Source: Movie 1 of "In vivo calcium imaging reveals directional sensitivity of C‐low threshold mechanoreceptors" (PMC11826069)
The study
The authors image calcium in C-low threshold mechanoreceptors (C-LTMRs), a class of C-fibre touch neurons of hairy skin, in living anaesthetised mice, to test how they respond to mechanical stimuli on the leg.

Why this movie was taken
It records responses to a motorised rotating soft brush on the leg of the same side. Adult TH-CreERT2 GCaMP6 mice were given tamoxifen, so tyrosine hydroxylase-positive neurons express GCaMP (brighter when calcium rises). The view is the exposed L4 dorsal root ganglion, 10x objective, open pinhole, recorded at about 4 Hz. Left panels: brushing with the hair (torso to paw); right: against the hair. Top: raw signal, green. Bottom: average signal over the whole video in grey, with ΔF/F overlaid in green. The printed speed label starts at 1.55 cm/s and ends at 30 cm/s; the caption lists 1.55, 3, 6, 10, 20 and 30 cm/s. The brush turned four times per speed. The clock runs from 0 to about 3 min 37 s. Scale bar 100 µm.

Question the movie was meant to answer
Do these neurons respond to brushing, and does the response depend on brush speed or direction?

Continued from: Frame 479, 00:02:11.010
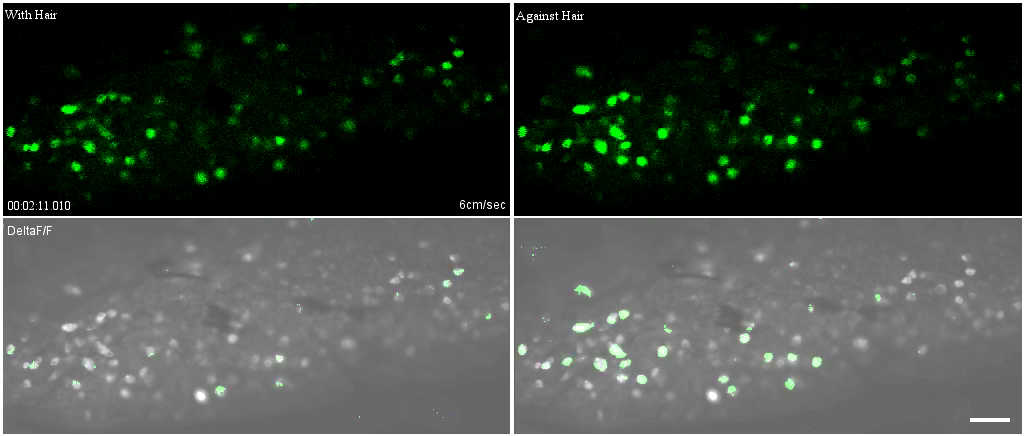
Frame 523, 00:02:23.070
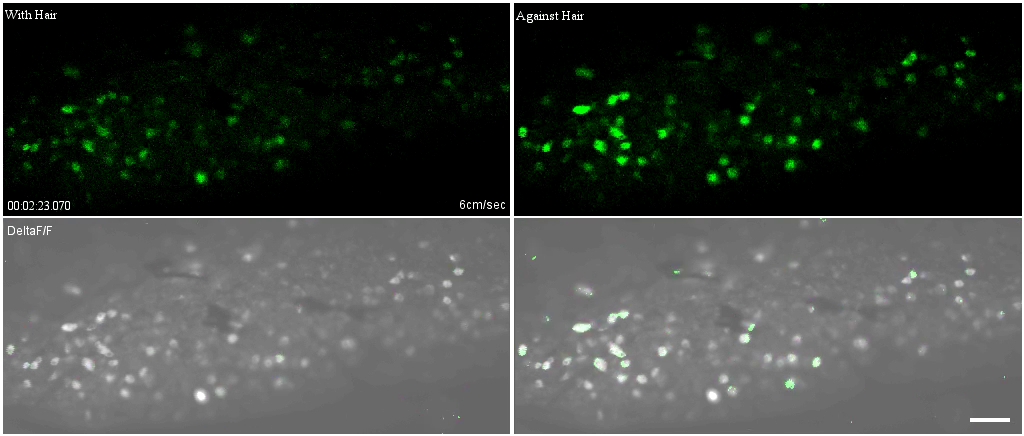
The C-LTMRs follow the brush turn by turn at 6 cm/s. After the wave at 131.0 s, somata are bright again at about 135, 139.2 and 143.1 s and dim between, matching the predicted interval of roughly 4 s and probably making four turns. The troughs at 137.0 and 141.4 s are close to rest, so calcium does not visibly build up across turns.

Instead the response shrinks, and direction matters. With the hair, the population peak drops by about 40% on the second turn and by about 60% by the last. Against the hair it declines only by about 20%, and strong responses recur. Fatigue that recovers incompletely in 4 s fits, with stronger hair deflection still a plausible reason for the larger response against the hair; a change in brush contact is also possible.

Fatigue is not uniform: against the hair, some dense-group neurons lose a third or more of their first-turn brightness while neighbours hold theirs, although saturation may hide smaller losses. The far cluster, dim against the hair at 131.0 s, was late rather than weak: it brightens by 131.6 s and responds on every turn. Its lag behind the dense group keeps the sweep order at this speed.

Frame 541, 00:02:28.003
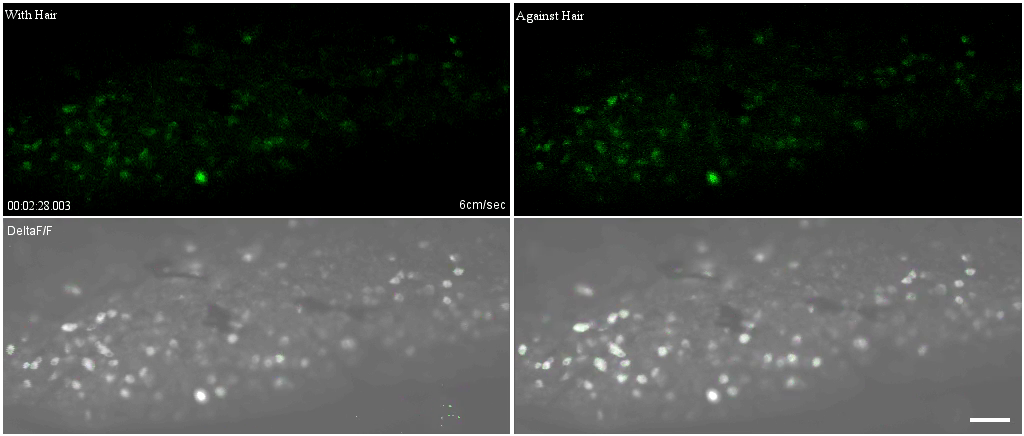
The C-LTMRs finish their fourth response at 6 cm/s and return to rest. Against the hair, many somata are still bright at 143.6 s, but most fade sharply by 144.7 s and only a few dense-group neurons linger; by 146 s both directions are near baseline. At the earlier 4 s spacing another wave was due near 147 s, and none is seen through 148 s, which supports the count of four turns.

The last wave keeps its sweep order. With the hair, the solitary soma outside the dense group gains ΔF/F only at 143.6 s, as the others fade; against it, that soma is already fading while far-cluster neurons strengthen. Receptive-field position therefore still sets timing at this speed.

Resting brightness now looks similar in both directions, so the stronger responses against the hair probably reflect greater evoked spiking rather than a brighter baseline. The rapid fall, within about 2 s, suggests little afterdischarge, although sparse spikes could go undetected.

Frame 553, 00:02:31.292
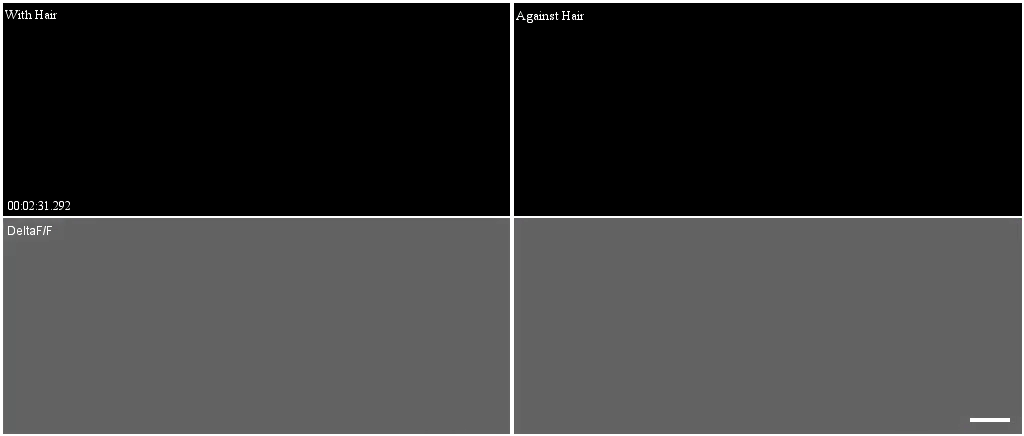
The C-LTMRs stay at rest after the 6 cm/s brushing, and no soma shows a fresh rise in either direction through 150.7 s. A fifth turn at the roughly 4 s spacing would have been obvious by then, so the count of four turns looks secure. The silence also shows no sign of delayed afterdischarge or spontaneous bursts, though single spikes could go undetected. The dim somata change little over these seconds, so their remaining glow is probably mostly resting GCaMP fluorescence rather than calcium still draining away. At 151.3 s the recording is blanked between speed blocks, so the loss of signal says nothing about the neurons.

If 10 cm/s comes next on the same path, turns should be about 2.6 s apart. The calcium signal took about 2 s to fall at 6 cm/s, so successive responses may start to merge. Shallower troughs would then reflect slow calcium and GCaMP decay as much as continuous firing.

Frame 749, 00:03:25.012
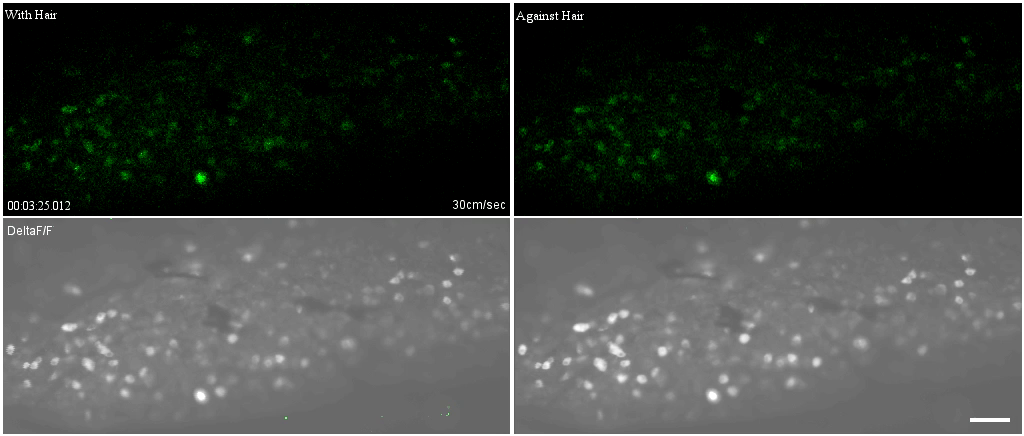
The C-LTMRs have been through two faster tests and are at rest as the third, 30 cm/s, begins. At 10 cm/s, four brief responses came about 2.2 s apart against the hair (163.4 to 169.9 s), separated by clear dips, so the predicted merging largely failed. They shrank steeply, the last peak being about a third of the first, which suggests that recovery cannot keep up with this turn interval. With the hair only a weak flicker followed each turn, though the far cluster still rose first, at 162.8 s.

At 20 cm/s the directions part sharply. Against the hair, nearly all the responsive neurons, including the far cluster, brightened within a second and stayed high from about 186.4 to 190.2 s. Ripples roughly 1.1 s apart ride on this plateau, so successive turns remain visible but calcium does not clear between them. With the hair, about a third of those neurons respond, weakly. The return of strong signals after the decline at 10 cm/s fits fatigue that recovers between blocks, helped by summation; renewed brush contact is possible.

Most somata were at rest by about 194 s, one central neuron fading last. In other work, human C-tactile afferents fire only a few spikes to a 30 cm/s stroke (PMC9190740). If the path is unchanged, turns should now come every 0.9 s or so, so bursts would probably fuse further.

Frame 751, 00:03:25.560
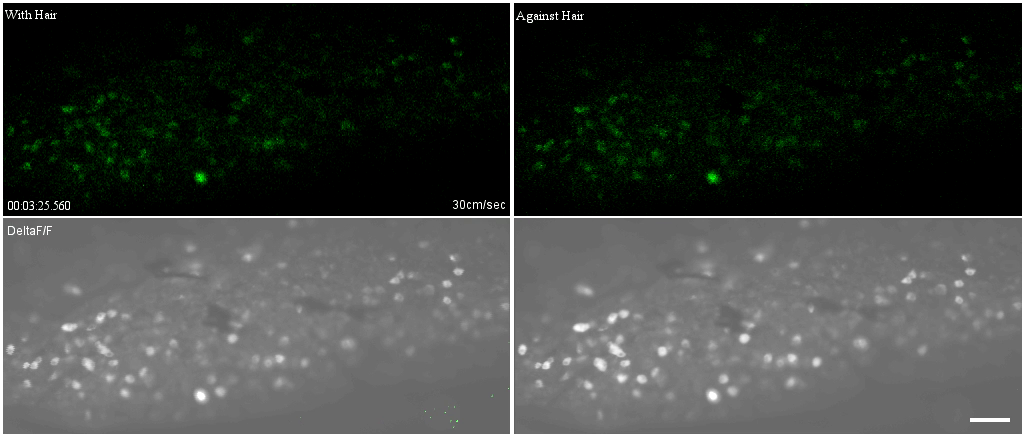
The C-LTMRs remain at rest in both directions, with no response to 30 cm/s yet. No soma gains ΔF/F over this half-second, and the small brightness differences among dim somata are no larger than the grain of the raw signal. The few overlay specks lie outside the cell bodies, beyond the ganglion edge, so they are noise rather than neuronal activity.

If the path is unchanged, a brush already moving at 30 cm/s would cover about 16 cm in this time, more than half a turn. Conduction along slow C-fibres over a mouse leg should add only about a tenth of a second, and GCaMP's rise a little more. The silence therefore probably means the bristles have not yet reached the receptive fields, as in the quiet seconds that opened the earlier blocks, and it should not be read as insensitivity to fast brushing.

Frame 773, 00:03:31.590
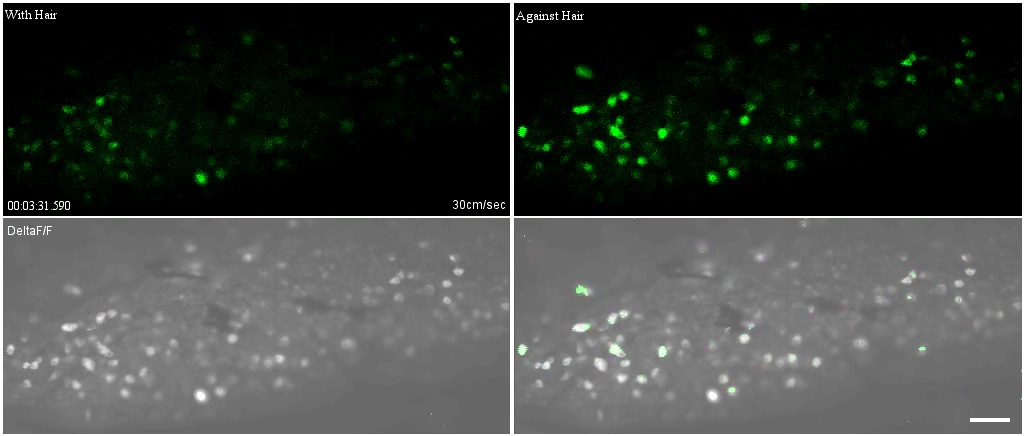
Brushing at 30 cm/s drives the C-LTMRs strongly against the hair but only weakly with it, a directional gap of about fourfold in population peak and similar to that at 20 cm/s. Against the hair, somata are still dim at 206.7 s, then dozens are brightening by 207.2 s. They keep strengthening to about 210.5 s and are fading by 211.6 s. This rise of roughly 4 s fits the time expected for four turns, so calcium from successive spike bursts has probably summed faster than the neurons could clear it, as predicted. Fusion is not complete: the signal dips at 209.9 s before its final rise, which suggests separate bursts. The far cluster brightens more slowly, becoming clear by 208.3 s, and the isolated neuron below it shows ΔF/F by 209.4 s, through later contact or gradual build-up.

With the hair, a few dense-group neurons brighten modestly, and one neuron beside the constantly bright soma does so clearly at 210.5 s. Brief contact alone cannot explain this weakness, since nominal speed is the same. Fast bristles may glide over flattened hairs but bend opposed ones further; fatigue or lighter contact in that recording remains possible.

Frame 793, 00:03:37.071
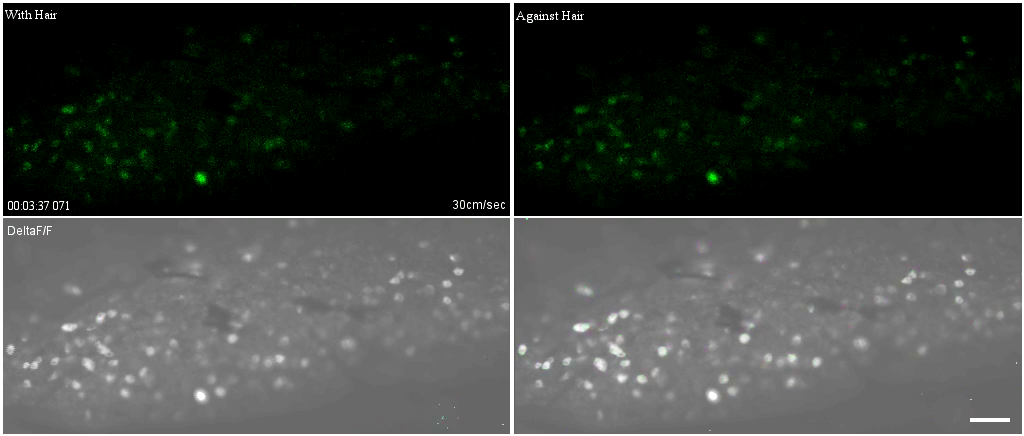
The C-LTMRs return to rest after the 30 cm/s brushing, which fits the fourth turn having ended. Against the hair, most somata lose much of their brightness between 211.6 and 212.7 s, including the isolated neuron below the far cluster. A few dense-group neurons and one at the ganglion margin fade by about 213.8 s, and little changes after that. This fall over 1 to 2 s outlasts the expected 0.9 s turn interval, so it supports summation of successive bursts. It also leaves little room for prolonged afterdischarge, though sparse spikes could be missed.

With the hair, no late wave appears, so the weak response was not merely delayed. Both directions settle to similar dim levels while the constantly bright soma holds steady, so unequal baselines are an unlikely cause.

Across the six speeds, brushing in either direction activates the same neurons at 1.55 cm/s with nearly equal peaks, but the gap widens as speed rises: peaks against the hair are about 1.5 times larger at 6 cm/s, twice at 10 and three to four times at 20 and 30. With the hair, responders fall from all 60 bright neurons followed to 18; against it, 48 still respond at 30 cm/s. Speed was never tested apart from block order and turn interval, so this is not yet tuning.

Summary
C-LTMRs innervate hair follicles. From other work, hair deflection opens mechanosensitive channels in their endings, spikes travel to the ganglion, and calcium entry brightens GCaMP in the soma; in humans, moving single hairs is enough to fire these afferents (PMC12369303). At 1.55 cm/s, dozens of somata fired from about 3 s, stayed active for several seconds and faded by about 12 s. Four responses about 17 s apart ended before 66 s. At 3 cm/s, four shorter waves came about 9 s apart (about 82 to 112 s), and at 6 cm/s four came about 4 s apart (131 to 146 s). Some neurons, notably the far cluster, led with the hair and lagged against it, probably because receptive fields were reached in a different sequence.

At 10 cm/s four responses stayed separate, 2.2 s apart (about 163 to 171 s). Against the hair they ran together at 20 cm/s (about 186 to 191 s) and 30 cm/s (207 to 212 s), as calcium outpaced clearance, though ripples still marked successive bursts. Within each block up to 10 cm/s the responses shrank from turn to turn while resting brightness held, and the population returned to rest after every block.

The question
The C-LTMRs clearly respond to brushing: waves recur with each turn at 1.55 to 10 cm/s, with quiet or clear dips between them. Punctate von Frey touch, in the companion movie, activated far fewer of the same neurons (at most 21 of 60).

Direction matters, and more so at speed. At 1.55 and 3 cm/s mean peaks differ by under 10%, although many bright somata saturate and later turns are larger against the hair. Peaks against the hair are about 1.5 times larger at 6 cm/s, twice at 10 and three to four times at 20 and 30. The same trend holds in neurons that never saturate.

Speed also matters, but differently by direction. With the hair, responding neurons fall from 60 of 60 at 1.55 cm/s to 24 at 10 and 18 at 30. Against it, 44 respond at 10, 57 at 20 and 48 at 30. True speed tuning remains unsettled, because speeds rose in fixed order, faster brushing shortens both contact and rest, and calcium sums. One pair of recordings cannot exclude differences in brush contact or order.

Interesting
1. The directional gap grows with speed. Fast bristles may flatten hairs lying their way but bend opposed ones further, so only brushing against the hair keeps endings driven. Confidence is high for the gap in this pair of recordings, low for the cause, since the recording with the hair also fatigues more. Randomised speeds, alternating directions in the same animal and filming the hairs would test it.

2. Fatigue deepens as turns come faster. From first to fourth turn the typical neuron keeps 58, 52, 36 and 32% of its response with the hair at 1.55, 3, 6 and 10 cm/s, and 92, 86, 73 and 28% against it, yet signals are strong again against the hair at 20 cm/s. This suggests short-lived fatigue that recovers between blocks; in human work, 30 s rests are used to avoid it (PMC9190740). Confidence is moderate to high for the decline, moderate for the cause, as brush contact could drift. Varying the turn interval at fixed speed, with spike recording, would separate them.

3. A skin map in the ganglion is only hinted at. The far cluster's early firing with the hair and late firing against it repeats at the slower speeds, but across all neurons onset time is only weakly related to position. In the companion movie, a firm von Frey touch can activate widely scattered somata. Confidence is low. Touching small skin sites one by one would test whether neighbouring somata serve neighbouring skin.

